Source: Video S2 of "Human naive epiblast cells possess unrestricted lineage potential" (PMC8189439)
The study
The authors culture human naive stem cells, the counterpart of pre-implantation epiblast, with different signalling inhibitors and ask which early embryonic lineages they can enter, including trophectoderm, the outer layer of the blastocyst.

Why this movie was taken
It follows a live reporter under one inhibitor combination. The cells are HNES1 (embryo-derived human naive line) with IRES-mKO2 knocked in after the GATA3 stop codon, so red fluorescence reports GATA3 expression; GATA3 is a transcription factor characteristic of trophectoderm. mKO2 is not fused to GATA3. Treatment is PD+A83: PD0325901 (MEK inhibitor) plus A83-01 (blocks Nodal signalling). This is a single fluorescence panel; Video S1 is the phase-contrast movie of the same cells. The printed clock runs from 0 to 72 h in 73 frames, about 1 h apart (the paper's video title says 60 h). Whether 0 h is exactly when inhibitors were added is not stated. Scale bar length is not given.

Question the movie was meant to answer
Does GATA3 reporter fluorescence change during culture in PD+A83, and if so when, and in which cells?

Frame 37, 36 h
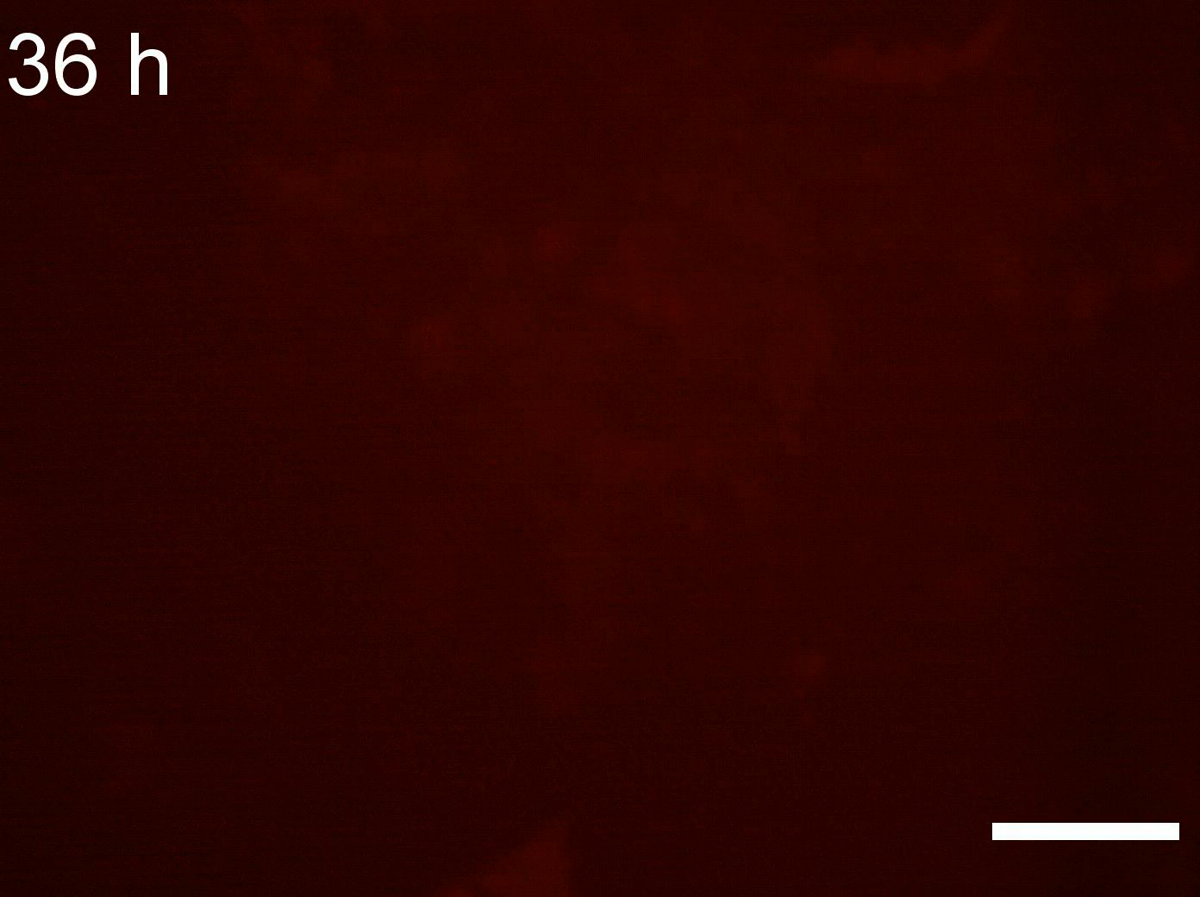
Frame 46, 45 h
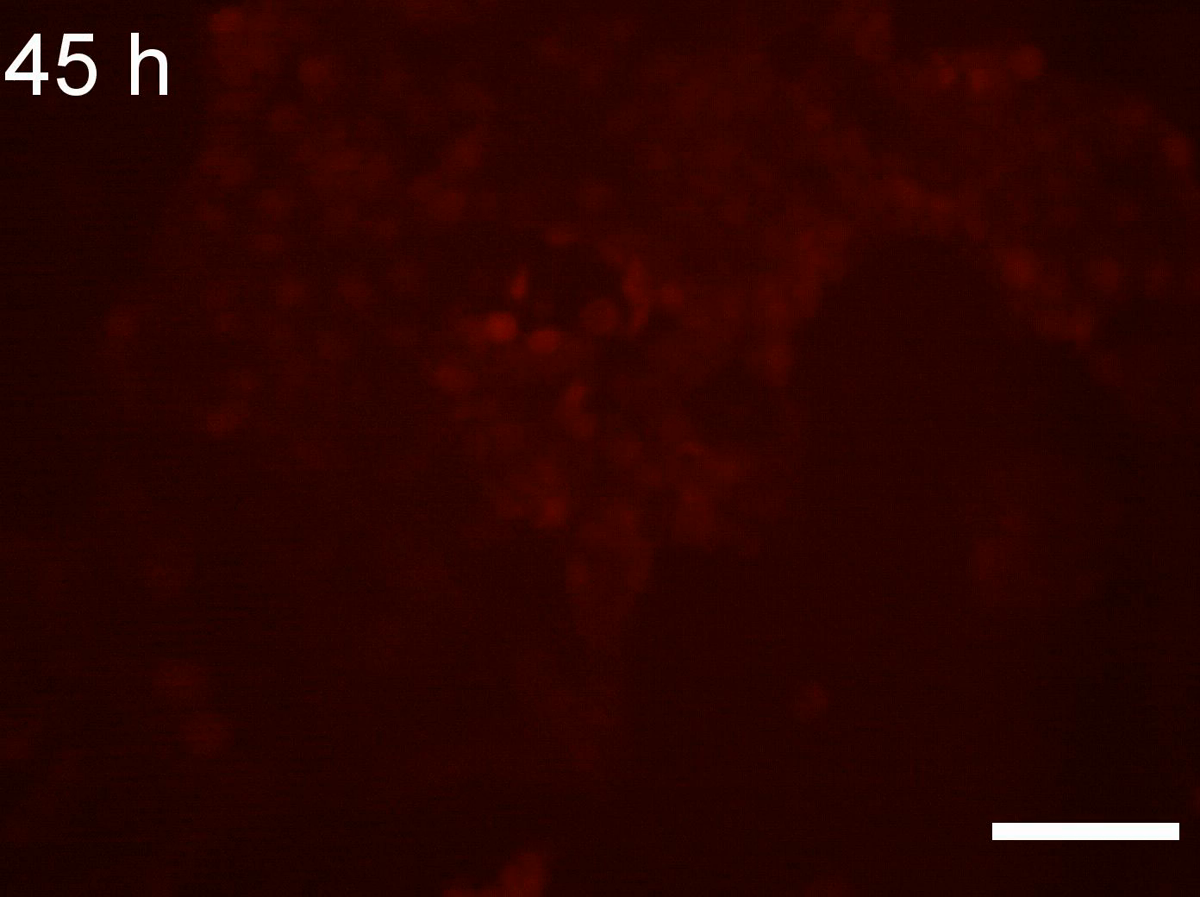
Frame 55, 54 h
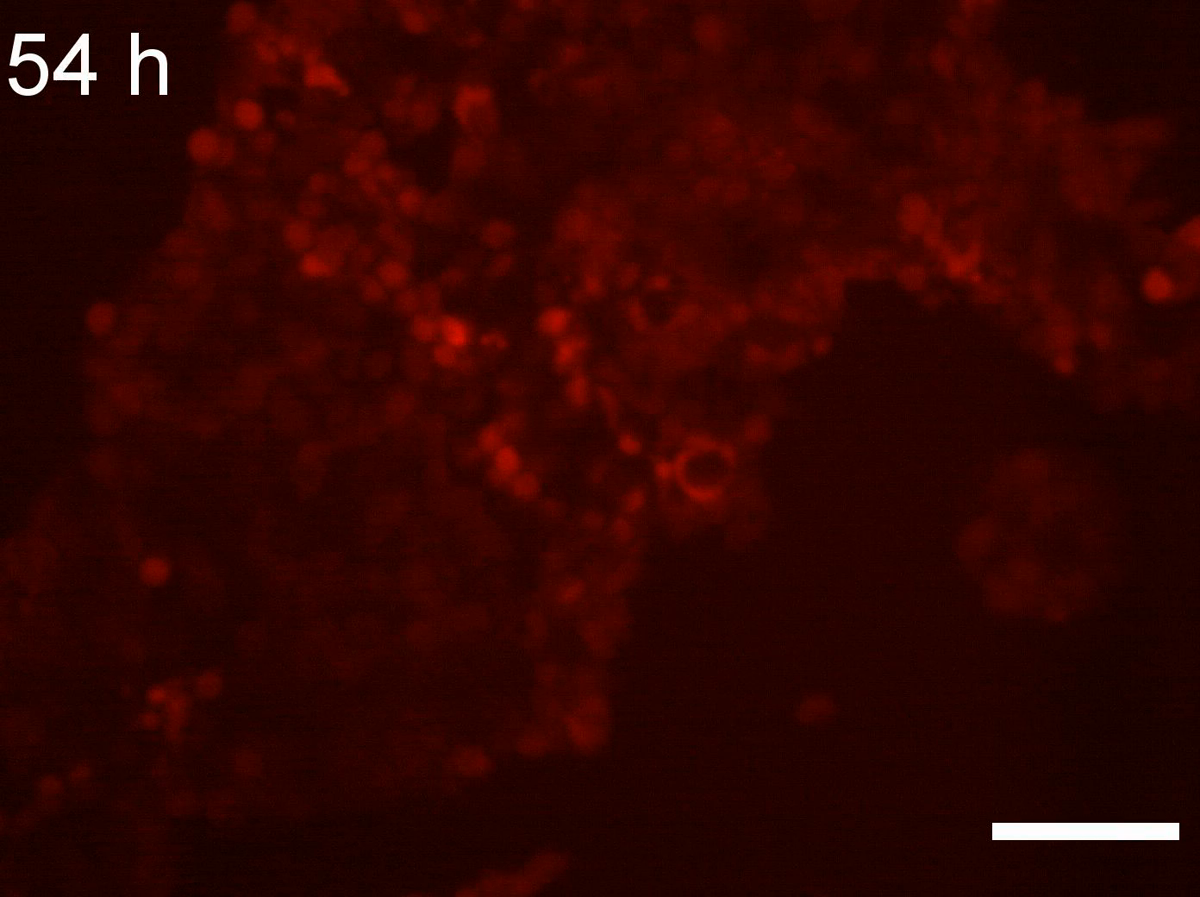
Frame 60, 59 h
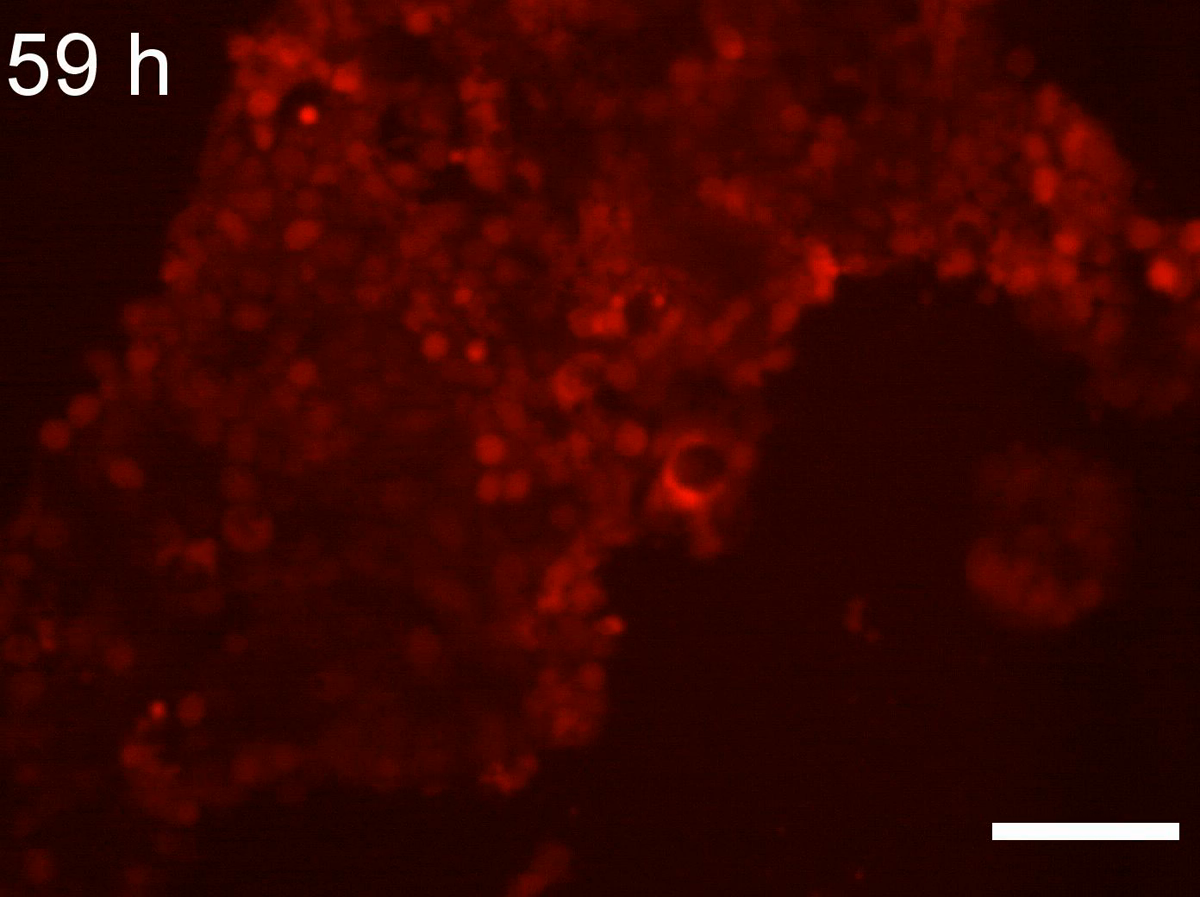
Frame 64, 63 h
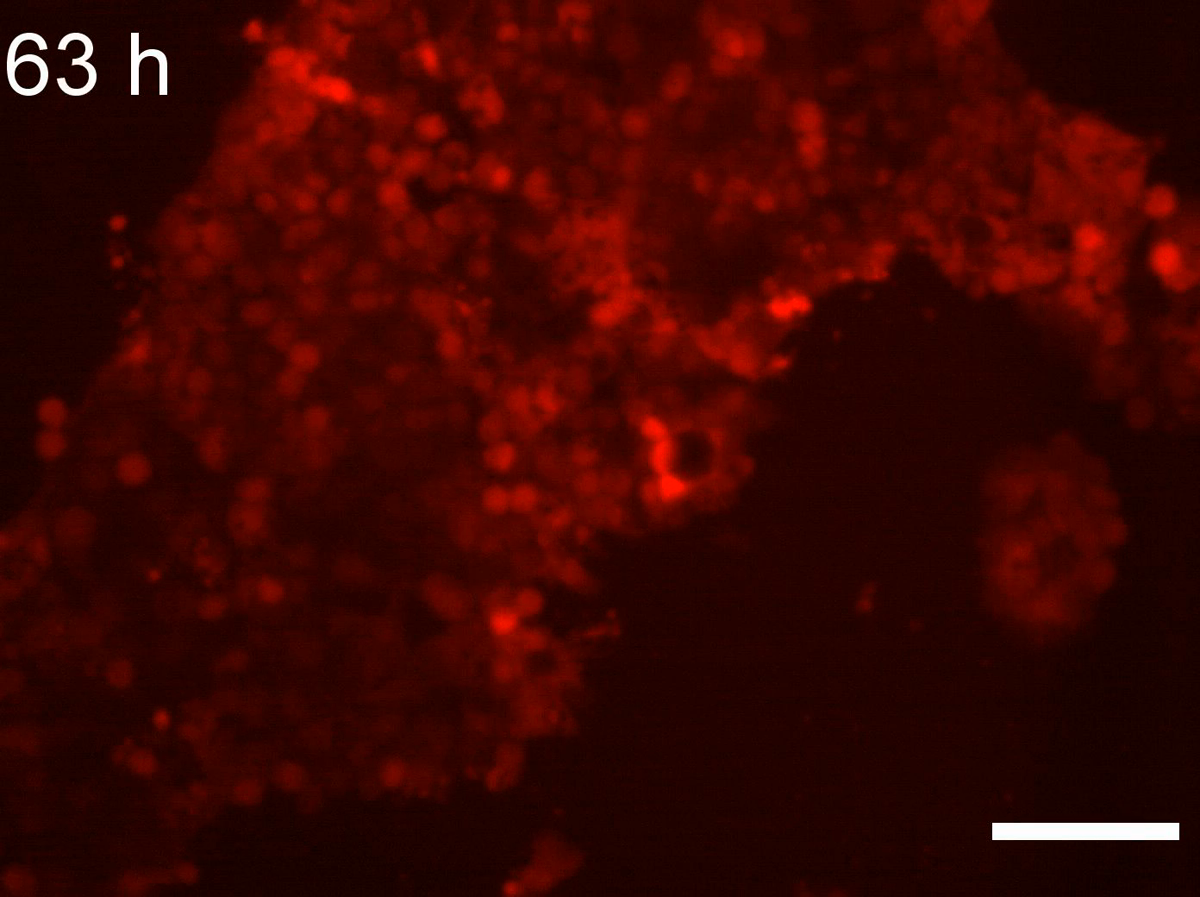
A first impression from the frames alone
The central 'tear' becomes a smooth, bright-rimmed circle and is gone an hour later, so it may have closed actively or been a second blister. The notes call this space an irregular hole that loses its outline. The close-ups add an intermediate state. The space is broad and irregular at 45-49 h and gains a bright arc on one side at 51 h. At 53 h a smaller, nearly circular dark disc with a bright crescent wall lies at that site, and by 54 h it is absent. A hole that shrinks and rounds before vanishing fits purse-string closure, known from epithelial wounds. A round lumen that vanishes within an hour fits a blister collapsing, as the longer-lived ring did at 65-66 h. Either reading means more than passive tearing: the GATA3-expressing cells would be resealing like an epithelium or forming repeated short-lived lumens. It is also possible that the circle is a separate object beside the old hole.

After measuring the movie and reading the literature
Human trophectoderm-like sheet fills its own gaps
A hole in a sheet of human trophectoderm-like cells did not itself round up: one corner was walled off as a circle about 35 micrometres wide that was gone an hour later, and the rest filled in over several hours; whether the circle was a closing hole or a bursting blister cannot be settled.

Two things must be said first. The mechanism cannot be tested here: there is no actin marker, no medium dye, no z-stack, and one frame per hour. And the test I had used to separate an open gap from a lumen, interior brightness, failed when checked: a pocket I called a gap is as bright inside, relative to its wall, as the long-lived ring.

What is seen. As naive cells become trophectoderm-like, they spread into a sheet, which tears open near its centre at 42-45 h. The reported circle is real: it is present at 52 and 53 h in red and phase, absent at 54 h, and scores above every one of 250 random positions searched per frame. There is no drift or duplicated frame. It is about 35 um wide if the bar is 100 um.

The first reading needs one correction. The tear did not turn into the circle. At 51 h the circle is an open corner of the tear; by 52-53 h a strengthening wall cuts it off, while the tear remains open beside it. At 54 h reporter-positive material covers the site, and the tear is filled by about 58 h.

How general is this? In this one field I followed five empty spaces by eye, not exhaustively, and all five were later filled. But two were seen cut off from a larger gap, one was both round and seen to shrink, and none showed the full sequence. The two largest filled untidily, without rounding. So the sheet fills its gaps; a rounded purse-string closure is not shown. Automatic counting found only the disc as a track and cannot support a broader number.

The circle itself may have been a corner of the gap that was covered (about 0.5) or a thin fluid blister that burst (about 0.35). Evidence against my preferred reading: it did not clearly shrink, it bulged into open space, it vanished abruptly, a nearby round object moved like a vesicle, and the paper reports fluid-filled cysts in adherent culture under this treatment (Figures 2C-F and S2A). Evidence for it is the origin as an open corner.

The paper does not mention gaps in the passages and figures examined, and the S1K stills skip these hours. Corner-first closure is known in keratinocytes, curvature-dependent closure in MDCK sheets, and spontaneous healing holes in a monolayer model. What is left as new is one field of a known behaviour in a new cell type.

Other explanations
(a) Thin-walled fluid blister or vesicle that formed at the gap edge and burst between 53 and 54 h: about 0.35, raised on checking. For: near-perfect circle bulging into open space, no shrinkage, abrupt loss, granules near the site at 54 h. The paper reports multiple cysts in adherent PD+A83 culture. Another round object at about (582,83) rounds up at 50-51 h near an empty space, and moves about 25 px by 52 h, as a vesicle would. Against: it began as an open corner, and its interior is smooth floor-like in phase (core s.d. 3.8-4.2). My earlier brightness argument fails: normalised core red is 0.09-0.11 for the disc, but 0.11-0.19 for the long-lived ring at similar radius (0.32-0.35 at 51-55 h), and 0.25-0.39 for the pocket I call a gap. It does not separate gaps from lumens.
(b) The whole tear shrank and rounded into the disc: rejected; both present together at 52-53 h.
(c) Rounded reporter-poor cell or debris: about 0.05; no nucleus or granules inside.
(d) Swelling dying cell or giant vacuole: about 0.1; rounded cells and debris are abundant, but the open-corner origin does not fit.
(e) Focus or display artefact: excluded by red and phase agreeing.

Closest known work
Nearest opened: PMC4309897 (passages): keratinocytes over non-adhesive gaps close high-curvature corners first, then form a circular actin purse-string; suspended bridges cited. Same: corner first, round outline. Differs: patterned gaps, another cell type, actin imaged.
PMC4510701 (passages): MDCK gap edges of strong negative curvature advance fastest. Differs: imposed gaps.
PMC13469578 (passages): model of spontaneous monolayer holes that heal or persist, prompted by MDCK data.
PMC11525174 (passages): MDCK sheets crack at junctions under tension; opening, not resealing.
PMC8189439 (source): adherent cysts in PD+A83, nearest to the blister rival.
Not opened: PMC12527913, PMC7810754 (abstracts), PMC10690596 (domes, abstract).
Left as new: only that gaps open and fill within hours in this newly induced human cell sheet, in one field. One search on gap closure in naive-derived trophectoderm found no match.

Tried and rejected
Interior red brightness as a gap-versus-lumen test: failed on my own positive case, dropped. Automatic count of enclosed gaps: 7 tracks, 1 longer than one frame (the disc itself), and it missed the main tear and right pocket, so the count of 5 is by eye and not exhaustive. First ring census picked bare background; corrected census ranks the disc first but many lower hits are gap corners or clock digits. Red-threshold gap area: unreliable before frame 50. Single shrinking hole: rejected. A candidate gap at (840,205) lies between rounded cells with no clear floor, not counted. The object at (582,83) moves like a vesicle, not counted as a gap.

